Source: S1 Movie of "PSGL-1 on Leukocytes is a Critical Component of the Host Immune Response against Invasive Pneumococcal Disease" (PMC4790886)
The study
The authors ask whether PSGL-1, a glycoprotein on the surface of leukocytes that binds selectins, has a part in how phagocytes deal with pneumococci. They use HL-60 cells (human line) differentiated to granulocytes, mouse neutrophils, binding assays and infected mice.

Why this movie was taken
It is the unblocked condition of a live-imaging pair. HL-60 cells with PSGL-1 left functional are infected with S. pneumoniae strain D39 (serotype 2) expressing GFP; in the companion movie PSGL-1 is blocked with the antibody KPL-1. Whether an isotype control antibody was added here is not stated. Live confocal microscopy with environmental control, single panel. Green: GFP bacteria. Grey: apparently a transmitted-light image showing the HL-60 cells, which carry no stated fluorescent label. The printed clock runs from 00:00:00 to 00:28:12 (h:min:s) over 29 frames, so about 1 min per frame if evenly spaced; some frames may be repeats. Scale bar 50 µm.

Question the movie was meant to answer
How do the HL-60 cells and the bacteria interact over about half an hour when PSGL-1 is not blocked, and does the association of bacteria with cells change over time?

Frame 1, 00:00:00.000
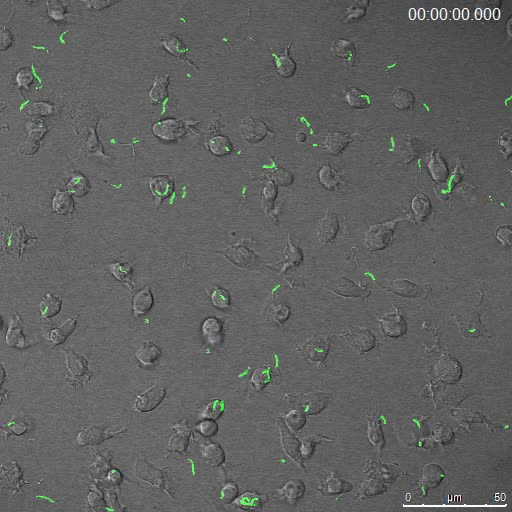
Differentiated HL-60 cells act as neutrophil-like phagocytes: they crawl by pushing actin-rich protrusions forward, bind bacteria through surface receptors and enclose them in phagosomes for killing. Their prey, *S. pneumoniae* D39, is non-motile and grows as pairs and chains, and its capsule normally hinders complement- and antibody-driven uptake. PSGL-1 is best known as the selectin ligand that lets leukocytes roll on endothelium; the experiment asks whether it also helps phagocytes capture or take up pneumococci. Here it is left unblocked, so the cells should show their full capacity.

The encounter is already under way at clock zero, which therefore need not be the moment of infection. Many cells have adhered and polarised, with ruffled edges and drawn-out tails, while others remain round. GFP-bearing chains, mostly about 5–10 µm long, lie free between cells, touch cell margins or fall within cell outlines. The load is uneven: a few cells carry several chains, some bent along the cell contour as if confined, yet many carry none. Those curved chains are probably internalised, but one overlaid view cannot separate engulfed from surface-bound bacteria. Later, GFP loss could mean killing, acid quenching in phagosomes, or drift out of focus.

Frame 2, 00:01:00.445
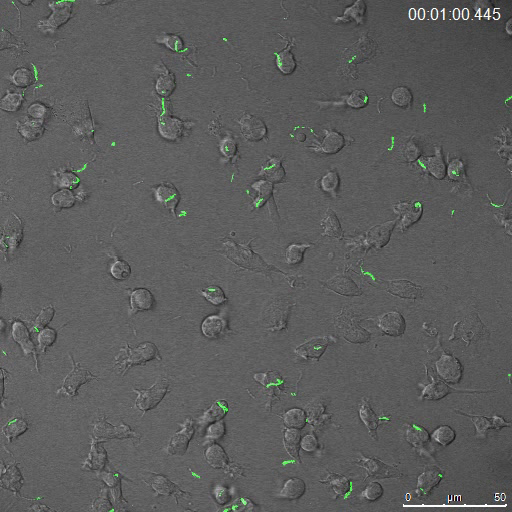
The HL-60 cells are remodelling their cortex fast enough to change shape within a minute, as expected when actin pushes protrusions out and myosin pulls the rear in. A smooth, round cell below the centre-left has spread a ruffled front, and others have stretched or rounded up. This constant probing probably brings non-motile chains within reach of receptors.

Contact looks dynamic. One cell that had a chain lying about 10 µm away now carries GFP within its outline, probably a capture, though one-minute sampling cannot prove it is the same chain. Another chain stays held between two neighbouring cells. Chains that curved along one cell's contour have given way to a straight one, so my reading of curvature as a sign of confinement is weaker than I suggested.

One rounded cell shows a vacuole but no longer its GFP. So quick a loss fits refocusing or detachment at least as well as killing.

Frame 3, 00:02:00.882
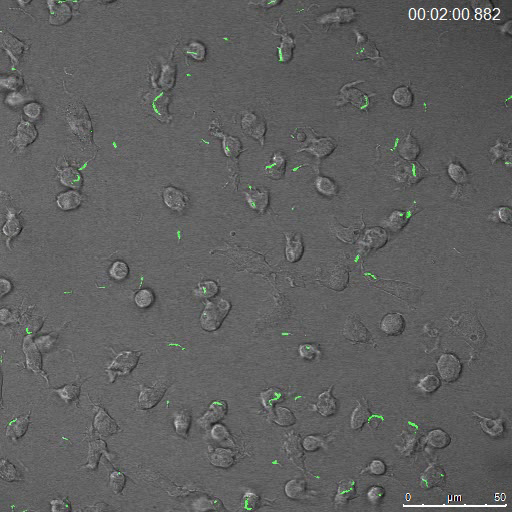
The HL-60 cells are now drawing bound chains into their own contours, the step that would lead from contact to engulfment. The chain that was held between two neighbours in the upper left now lies bent within the lower cell's outline. If it is the same chain, that cell has probably wrapped it, and the bending suggests a membrane cup working on an object roughly as long as the phagocyte. Near the lower right, another cell has a long chain curving around a small rounded lobe at its edge, possibly a similar early stage.

Several cells keep their GFP while changing shape: one rounds up from a spread form, and another shifts with its chain reoriented. This fits internalised or firmly bound bacteria. Association is not always stable, though. One loaded cell in the left-centre has lost its chain, through detachment or refocusing. The GFP seen across the field has fallen by more than a third since clock zero. Thin chain-like filaments now show in transmitted light without GFP, so many bacteria probably lie outside the confocal section rather than having been cleared.

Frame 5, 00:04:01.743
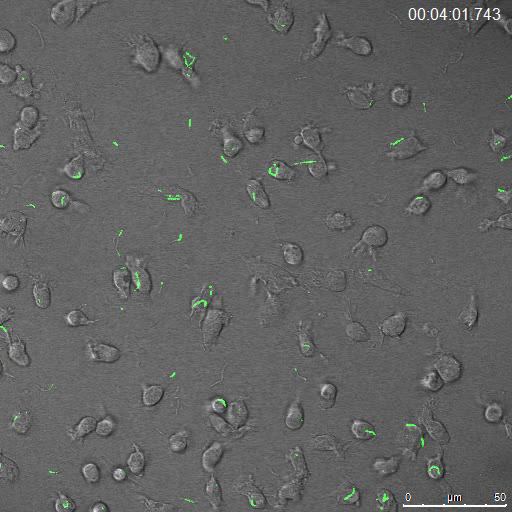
The HL-60 cells now close the distance to bacteria by crawling. Two previously round, GFP-free cells left of centre have probably become the elongated pair lying side by side there. A chain that stood beside one of them now falls along that cell's inner margin, at nearly its old position, so the cell seems to have moved about 10 µm to it. Several free chains elsewhere have hardly shifted, suggesting they rest on the substrate and that phagocyte motility sets the encounter rate. Large rounded cells at right stay nearly in place, so motility varies.

Loaded cells also seem to be packing their prey. A cell just above the centre that carried a short oblique chain now shows a loop of GFP within its outline, as if a long chain were folded into a tight compartment, though a second chain could have been added. Similar arcs lie in rounded cells lower down. Engulfment is likely but unproven.

Many free chains are only partly fluorescent: some have a GFP tip on a thin, unlabelled filament, and others show no GFP at all. The optical section therefore probably misses much of the bacterial load, and a GFP-free cell need not be bacteria-free.

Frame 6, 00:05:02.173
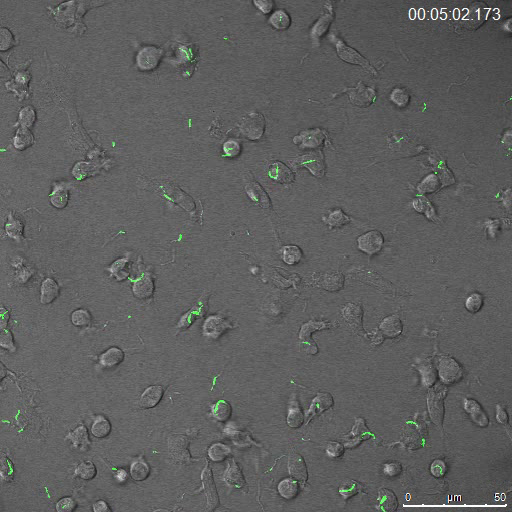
The HL-60 cells go on enclosing the chains they touch. Right of the looped cell above the centre, a chain that mostly projected beyond its holder now lies within that cell's broadened outline, so the cell has probably spread over it. Nearby, a cell that had a chain just outside it has rounded up, and a chain now lies against its margin. Just left of centre, an arc and separate short pieces have given way to a continuous zigzag inside one elongated cell, perhaps gathered as it contracted.

The pair at left corrects my earlier reading: as the right-hand cell rounds up, its "inner margin" chain arcs along its outer edge toward the neighbour, so it was probably surface-bound. At lower left, a round cell has spread very thin, leaving three chains across its faint outline, though lysis or departure is possible.

Looped and arc-shaped GFP persists in several rounded cells, giving no sign of rapid killing.

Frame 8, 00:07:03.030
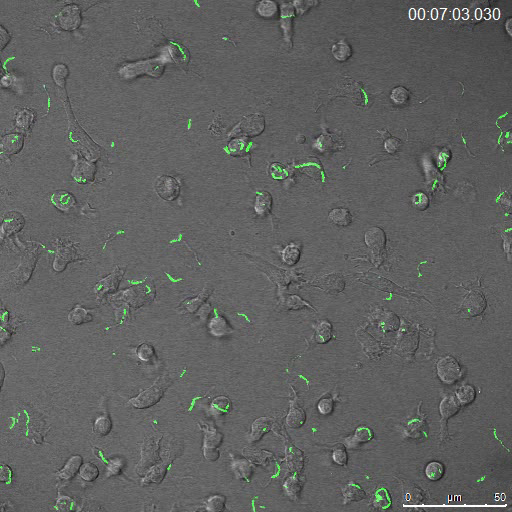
The HL-60 cells now show more GFP, but the free chains account for most of the increase. Total GFP area has more than doubled since 5 min, and it has grown several times faster outside the cells than within their outlines. One free chain that has kept its place shows why: a length that was unlabelled at 5 min is now fluorescent. Refocusing, probably with some settling, therefore explains much of the rise, and it is not evidence of more uptake.

Individual cells tell more. The rounded cell with an arc above the lower centre has stayed in place while its GFP now crosses its interior as an angled chain, consistent with cargo shifting inside or the cell rotating. Arcs and loops also fill rounded cells at left and right, where long chains are probably being bent to fit.

Retention is uneven: the zigzag cell near the centre has given way to a cell with only a trace of GFP, so my idea of gathered cargo is doubtful. Likewise, the chain I thought a cell had spread over now runs along that cell's outer edge, suggesting binding rather than engulfment. The lower-left chains remain nearly in place beside the thin cell, apparently uncollected.

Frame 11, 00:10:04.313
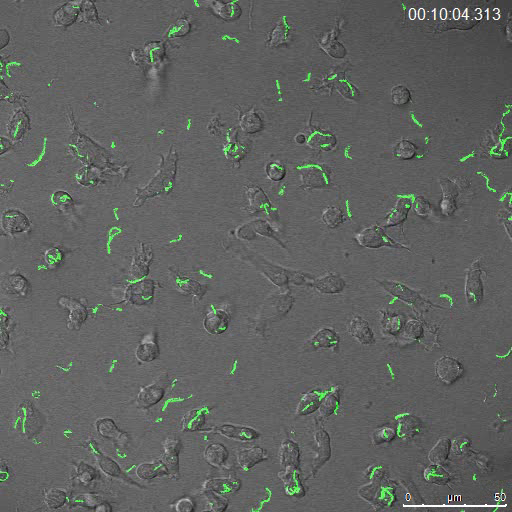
The HL-60 field shows about twice as much GFP as at 7 min, but free and cell-associated chains have increased together, so this is not yet evidence of heavier loads. The cells' transmitted-light contrast has also turned from bright to dark since 8 min, which points to a shift in focal plane. A round cell near the lower right, almost fixed in place, went from a few GFP spots to a bright mass within a minute and still holds chains at 10 min. It probably already held an arc at 4–5 min, so cargo returning to focus is at least as likely as fresh capture.

Contact does not guarantee capture. Below the centre-left, a cell that held an angled chain flattened against a neighbouring free chain. It was then probably the loaded cell about 15 µm from that chain, which was left behind. Another rounded cell has kept a chain jutting from its upper edge since 7 min, so engulfment there looks slow or stalled. End-on contact alone should not block it: in macrophages, filament uptake relies on attachment at the pole (PMC11410268). The large arc above the centre likewise keeps its place and bend, which fits firm surface attachment better than a phagosome.

Compact arcs still fluoresce in several cells, so rapid killing remains unsupported.

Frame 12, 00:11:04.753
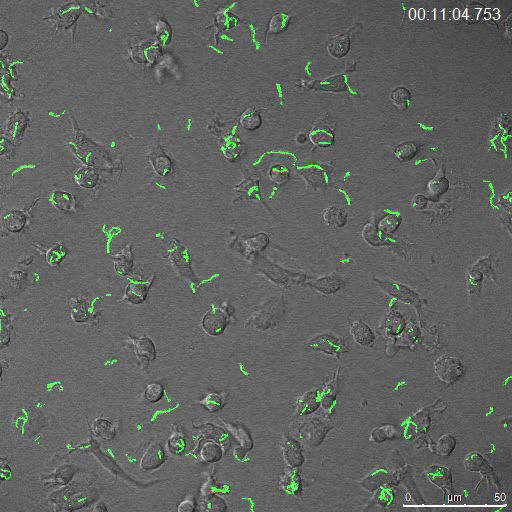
The HL-60 cells are still reaching new prey by moving onto it. At left of centre, a blebbing cell without GFP at 10 min has shifted about 5 µm toward the chain beside it; that chain now extends from its margin, and small GFP spots lie within its outline. Capture is under way, though most of the chain remains outside.

Right of it, a loaded cell has probably crawled about 10 µm away, drawing out a tail with a chain at its tip. In polarised neutrophils PSGL-1 gathers at the rear together with flotillin caps, but only a minority of neutrophil-like HL-60 cells formed such caps (PMC2671458). Tail binding is therefore possible, but chance contact or detachment would look similar.

Of the stacked pair, the lower cell keeps the chain as the upper one draws away, its margin pulled to a point at one end of the chain, suggesting firm adhesion. The jutting chain nearby remains stalled. A long chain has newly appeared around a cell above the centre, so supply from the medium still complicates population counts.

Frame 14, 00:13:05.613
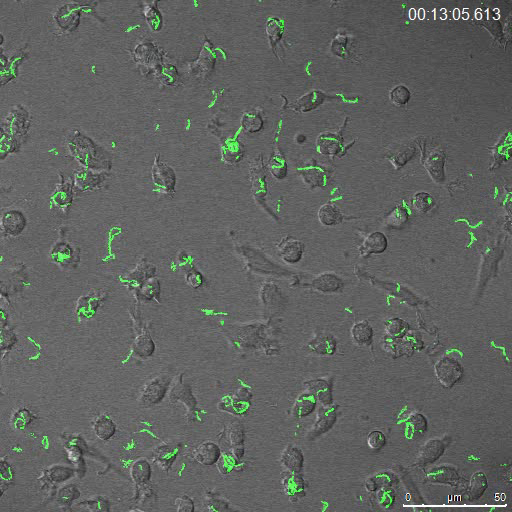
The HL-60 cells are completing some captures and abandoning others. At left of centre, the cell that had moved onto a projecting chain has shifted about 5 µm further toward it, and looped GFP now lies mostly within its outline. This is one of the clearest contact-to-collection sequences so far; a membrane cup has probably wrapped and bent the chain, though closure cannot be seen.

At lower left, the thin cell has become a compact body around its looped chain, so it probably contracted over bacteria I had called uncollected, and lysis looks unlikely.

The stalled attachment below the centre has failed: the rounded cell is gone, probably spread just to the right, and a free chain lies near where its chain jutted.

The cell with a chain at its tail tip has probably withdrawn to that tip, leaving GFP clumps where its body was. I may therefore have mistaken front for rear, which weakens my tail-binding suggestion.

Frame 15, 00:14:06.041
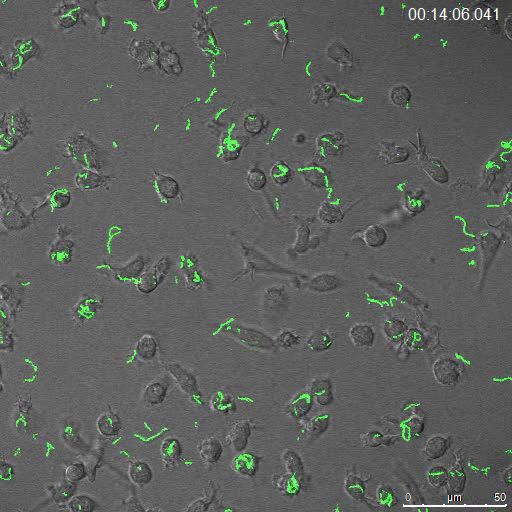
The HL-60 cells are compacting bound chains as they contract, the likely step between spreading over bacteria and closing around them. Below and left of centre, large loops that overran a small irregular cell now lie within a round outline. A little lower, a clump with projecting chains has probably become the bright coil in another rounded cell. Cortical contraction would fold the chains inward, though sealed phagosomes remain unproven.

Attachment also looks mechanically strong. One elongated cell has shifted about 7 µm, apparently drawing the chain at its trailing tip along. Another rounds up while its neighbouring chain still juts from the margin, so contraction alone does not ensure engulfment.

The abandoned-looking chain below the centre has swung and shifted about 8 µm to the tip of the newly elongated cell, so my "failed" attachment may have stayed tethered or re-formed. Several nearby cells remain GFP-free, so uptake is still uneven.

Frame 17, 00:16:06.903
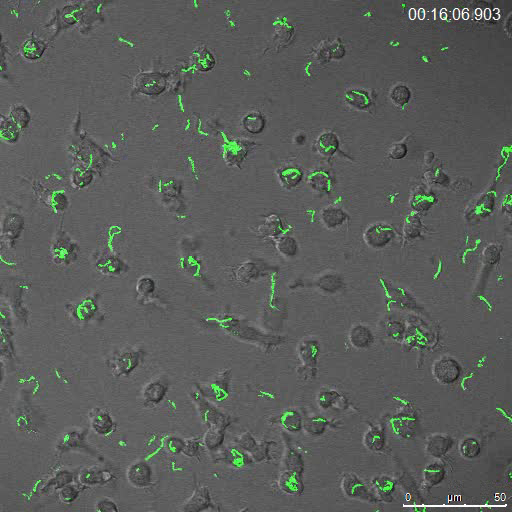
The HL-60 cells are turning nearby chains into cell-associated cargo, mostly by moving onto them. The clearest case is at upper right: a cell with a chain beside it has advanced about 15 µm, and a similar chain, near its old place, now curves within the cell's outline. At lower left, the rounded cell with a jutting chain has probably shifted about 12 µm onto it. A nearly stationary, previously GFP-free cell right of centre now has a chain along its inner margin, so it has probably gained bacteria.

The large arc above the centre once overran its holder; it now follows the inside of that rounded cell. I argued there for stable surface attachment, but gradual wrapping now looks likelier, though closure is unseen.

The large round cell at lower right still lacks GFP despite chains nearby, so proximity is not sufficient. A new long chain near the centre shows that supply continues. Bright cargo persists in many cells, with no clear sign of killing.

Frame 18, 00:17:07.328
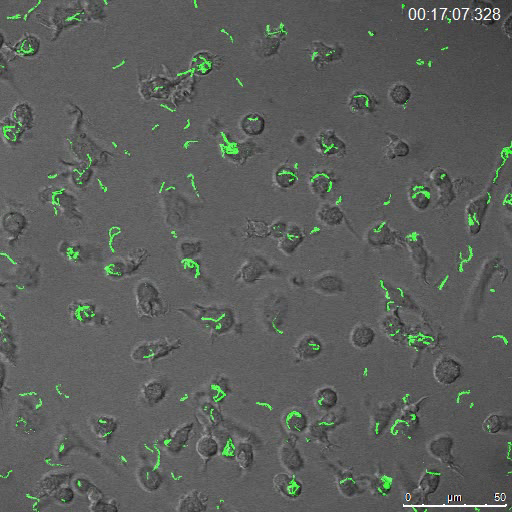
The HL-60 cells are contracting onto chains they already hold. Near the centre, an elongated cell with a branched chain at one end has pulled its body about 10 µm toward that end, so the chain now crosses a compact cell. The chain probably served as an anchor while actomyosin drew the rest in. Lower right of it, a two-lobed cell has rounded up around a hairpin of GFP.

New captures are likely too. Above the centre-right, a cell has spread with GFP inside its outline, and the chain just outside it is gone. In the stacked pair, the previously GFP-free lower cell now carries a branched chain, perhaps taken from the contact zone.

At right, a newly polarised cell holds its GFP at the broad end, opposite a thin tail, further weakening my rear-binding suggestion. One chain has shifted from across a lower-right cell to its edge, showing that overlap need not mean engulfment, and two round neighbours remain GFP-free.

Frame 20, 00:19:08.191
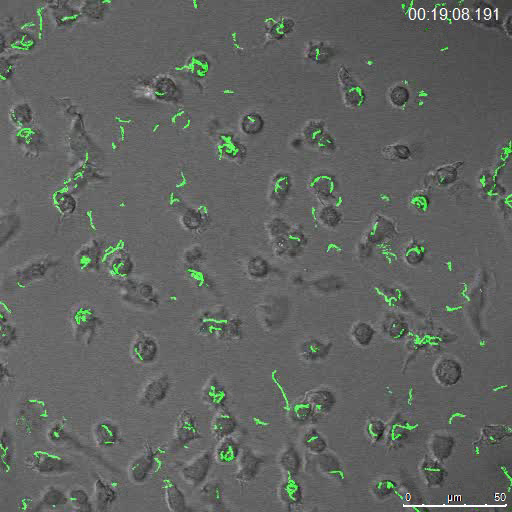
The HL-60 cells are still converting chains at their margins into compact cargo, by moving onto them and rounding up. The clearest new contact is left of centre. A looped free chain that had kept its place and shape there since 10 min now lies over the upper edge of a loaded round cell. The chain itself has turned and shifted about 6 µm, so that cell has probably pulled it in.

At upper centre, an irregular cell with chains across its top edge has advanced about 8–10 µm, and looped GFP now lies within its rounded outline. In the lower-centre cluster, a bright clump that lay between cells now forms a coil inside a round cell. Its GFP-free neighbour has probably moved over it, since the clump barely shifted. Both fit wrapping followed by cortical contraction, though sealed phagosomes are not shown.

At far right, the polarised cell has probably moved about 15 µm toward its thin end and the chain there. My "tail" may have been a leading or tethered process, so it gives no sound evidence about rear binding. Capture remains selective: the thin cell near the centre has lost its overlapping chain, by detachment or defocus, and two round cells right of centre stay GFP-free.

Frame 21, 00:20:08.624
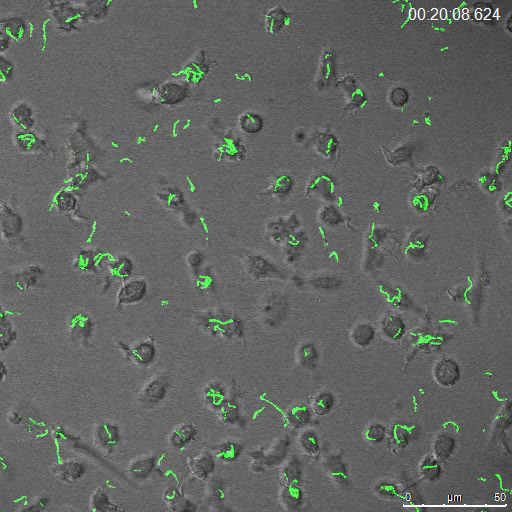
The HL-60 cells show that gathering chains into a compact form is reversible. The coil in the lower-centre cluster has opened into a flatter clump. At upper centre, the loop I described as compact cargo has given way to a straighter chain and a clump at the cell's margin. I read those shapes too readily as late engulfment: surface-bound chains, unsealed cups or cargo moving as a cell re-spreads would look the same.

Crawling still brings new contacts. Left of centre, a cell has probably moved about 10 µm onto a branched chain and trails a thin rear. The GFP at its former margin is no longer with it, and a free chain lies near that place, possibly its dropped load.

At upper centre-right, a cell has elongated with its chain aligned along its axis, so cortex and cargo are mechanically coupled. Several round cells stay GFP-free, while bright signal elsewhere gives no sign of widespread killing.

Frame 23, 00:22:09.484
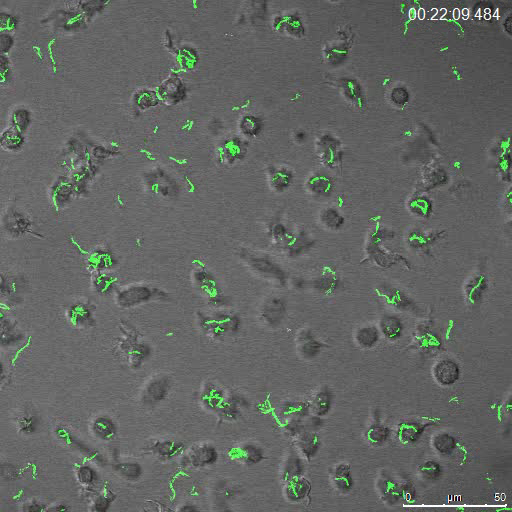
The HL-60 cells are again drawing bound chains into compact arrangements. At upper centre the straight chain and marginal clump have re-formed as a coil within a rounded cell, and the lower-centre clump has also recoiled. Both held their bacteria through opening and re-gathering, so attachment probably outlasts these cortical changes, whether or not a phagosome has sealed.

Contacts are still becoming larger loads. Left of centre, the arc between two cells, probably the looped free chain that one of them had reached by 19 min, is no longer separate. One cell has probably moved about 8 µm onto it and now carries dense, folded GFP, with another chain still projecting. If the chain is the same one, it has gone from long-undisturbed free chain to packed cargo in about five minutes. At far right, a cell beside a curved chain has gathered into an oval body around or beneath it. The thin, GFP-free cell near the centre is now bordered by a broken ring of GFP, probably surface-bound.

Not all cargo persists: a cell below the centre has lost its small GFP signal through defocus, detachment or killing. Two large round cells at lower right remain empty.

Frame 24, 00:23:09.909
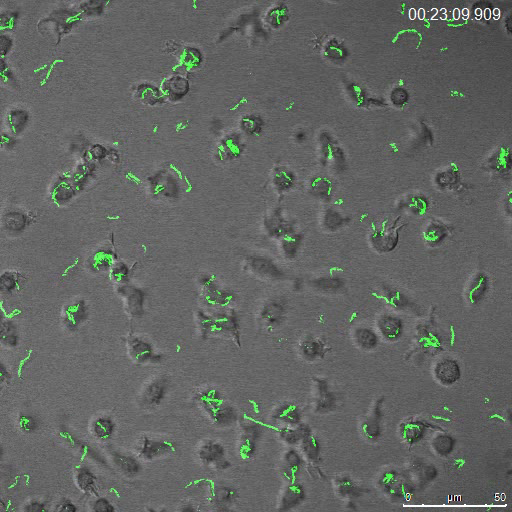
The HL-60 cells continue to pull on bound bacteria, and long chains can come under tension. At lower centre, the branched clump and its bent tail are replaced by a remarkably straight chain, more than 20 µm long. It spans from one cell to the upper end of a newly elongated, loaded neighbour, so they may be pulling on it together. Flow or a different chain could look similar.

Rounding still gathers cargo. Right of centre, a branched chain now forms a crescent in a compact cell, while an irregular neighbour has contracted, leaving chains along or beside thin processes at its upper edge. A GFP-free cell at right has moved about 7 µm and now has a chain at its margin.

Other loads open or shift: a folded clump left of centre becomes a broad arc as its cell spreads. The broken ring bordering the thin cell has given way to a short hook just outside it, so it was probably a loosely held or passing chain. The projecting chain at left is now separate. The cell below the centre that had lost its GFP shows faint specks again, which fits defocus better than killing. Two large round cells at lower right remain empty.

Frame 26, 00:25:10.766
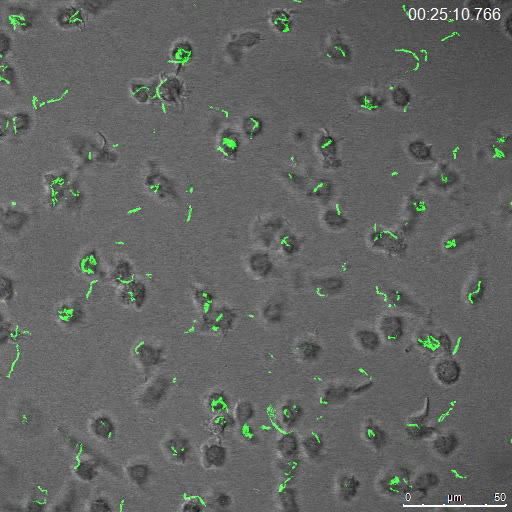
The HL-60 cells are still gathering chains, but their grip remains reversible. At lower centre, the straight chain is now curved, with one end still at the same cell and the other apart from the loaded neighbour. Its smeared free end probably moved during the scan, as a tether released at one end would, so this modestly supports tension.

Elsewhere, contraction compacts cargo: the broad arc at left-centre has become a ring inside a round cell, and in the pair near the centre the upper cell's broken arc has given way to clumps. A cell toward the lower left has probably advanced about 12 µm onto its neighbouring chain, now seen as pieces within its rounded outline. Right of centre, a nearly stationary, GFP-free cell now has a chain jutting from its edge.

Visible GFP across the field has fallen by about a sixth in two minutes, mostly among free chains. Collection would do this, but the cells also look darker and more blurred, so defocus contributes. At lower right, one cell's bright load is reduced to a short chain, through detachment, refocusing or killing. A dimmed load at lower left accompanies a faded cell outline, favouring defocus. The large round cells remain empty.

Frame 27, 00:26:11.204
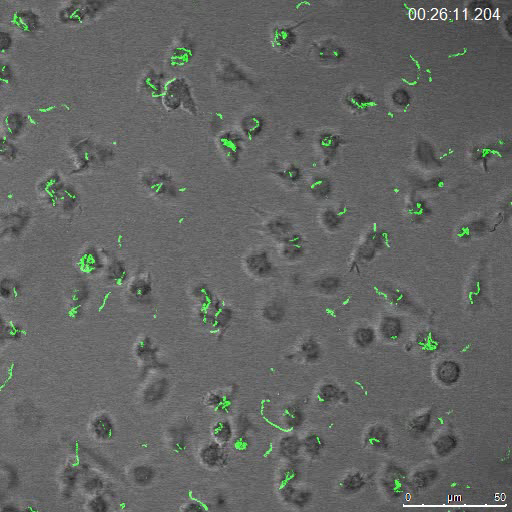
The HL-60 cells are still folding some loads tightly while dropping others. At left-centre, the ring-bearing cell has stayed in place and now holds a dense, filled coil. In the pair near the centre, bright clumps have opened into chains running along both cells, and the free chain beside them is no longer separate, so it was probably gathered in.

Other attachments fail. Below the coil, a cell that had held a dense coil or clump since about 13 min has probably shifted about 6 µm, with a clump now lying largely outside its outline. Part of that cargo may have been surface-bound all along, but the outline is so faint and blurred that the cell's true edge is uncertain. The stacked pair has parted with only small loads. At lower centre, the tight ball of GFP lies beside a faint cell rather than clearly inside one, confirming that compact shape alone does not show engulfment.

The long chain's free end now hooks sharply while its other end stays at the same cell, which fits a flexible tether. The large round cell at lower right remains empty.

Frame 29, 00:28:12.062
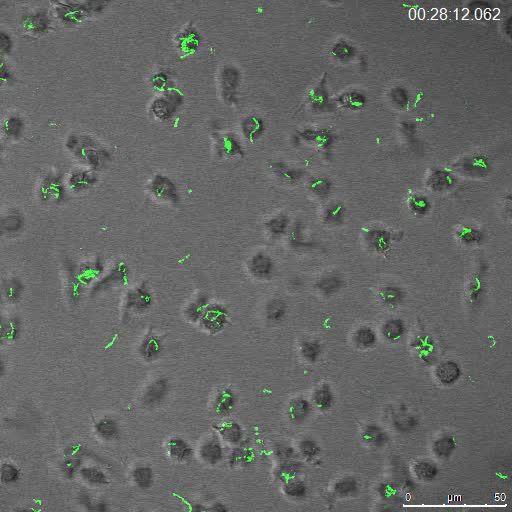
The HL-60 cells end the sequence with mostly cell-associated bacteria, still actively rearranging their loads. Right of centre, the cell that acquired a jutting chain now has a similar chain within its outline while barely moving, so it has probably drawn or wrapped it inward. The pair near the centre has contracted, its long chains now an angular loop in the rounded right-hand cell, and a small cell to its left has rounded up around a hairpin of GFP.

The dense left-centre coil has opened as its holder spread, apparently reaching the clump its neighbour left behind; I should not treat filled coils as later-stage engulfment. The lower-centre ball has loosened too. The long tethered chain is gone, possibly released, broken or gathered.

Visible GFP is down by about a quarter in two minutes. Free chains fall most, but GFP within cell outlines falls too, so this is not simply a transfer from medium to cells; the darker, blurred cells point to defocus as a large part of it. Conspicuous loads persist in several cells and the large round lower-right cell remains empty: uptake is uneven and killing undemonstrated. PSGL-1's contribution can only be judged against the blocked movie.

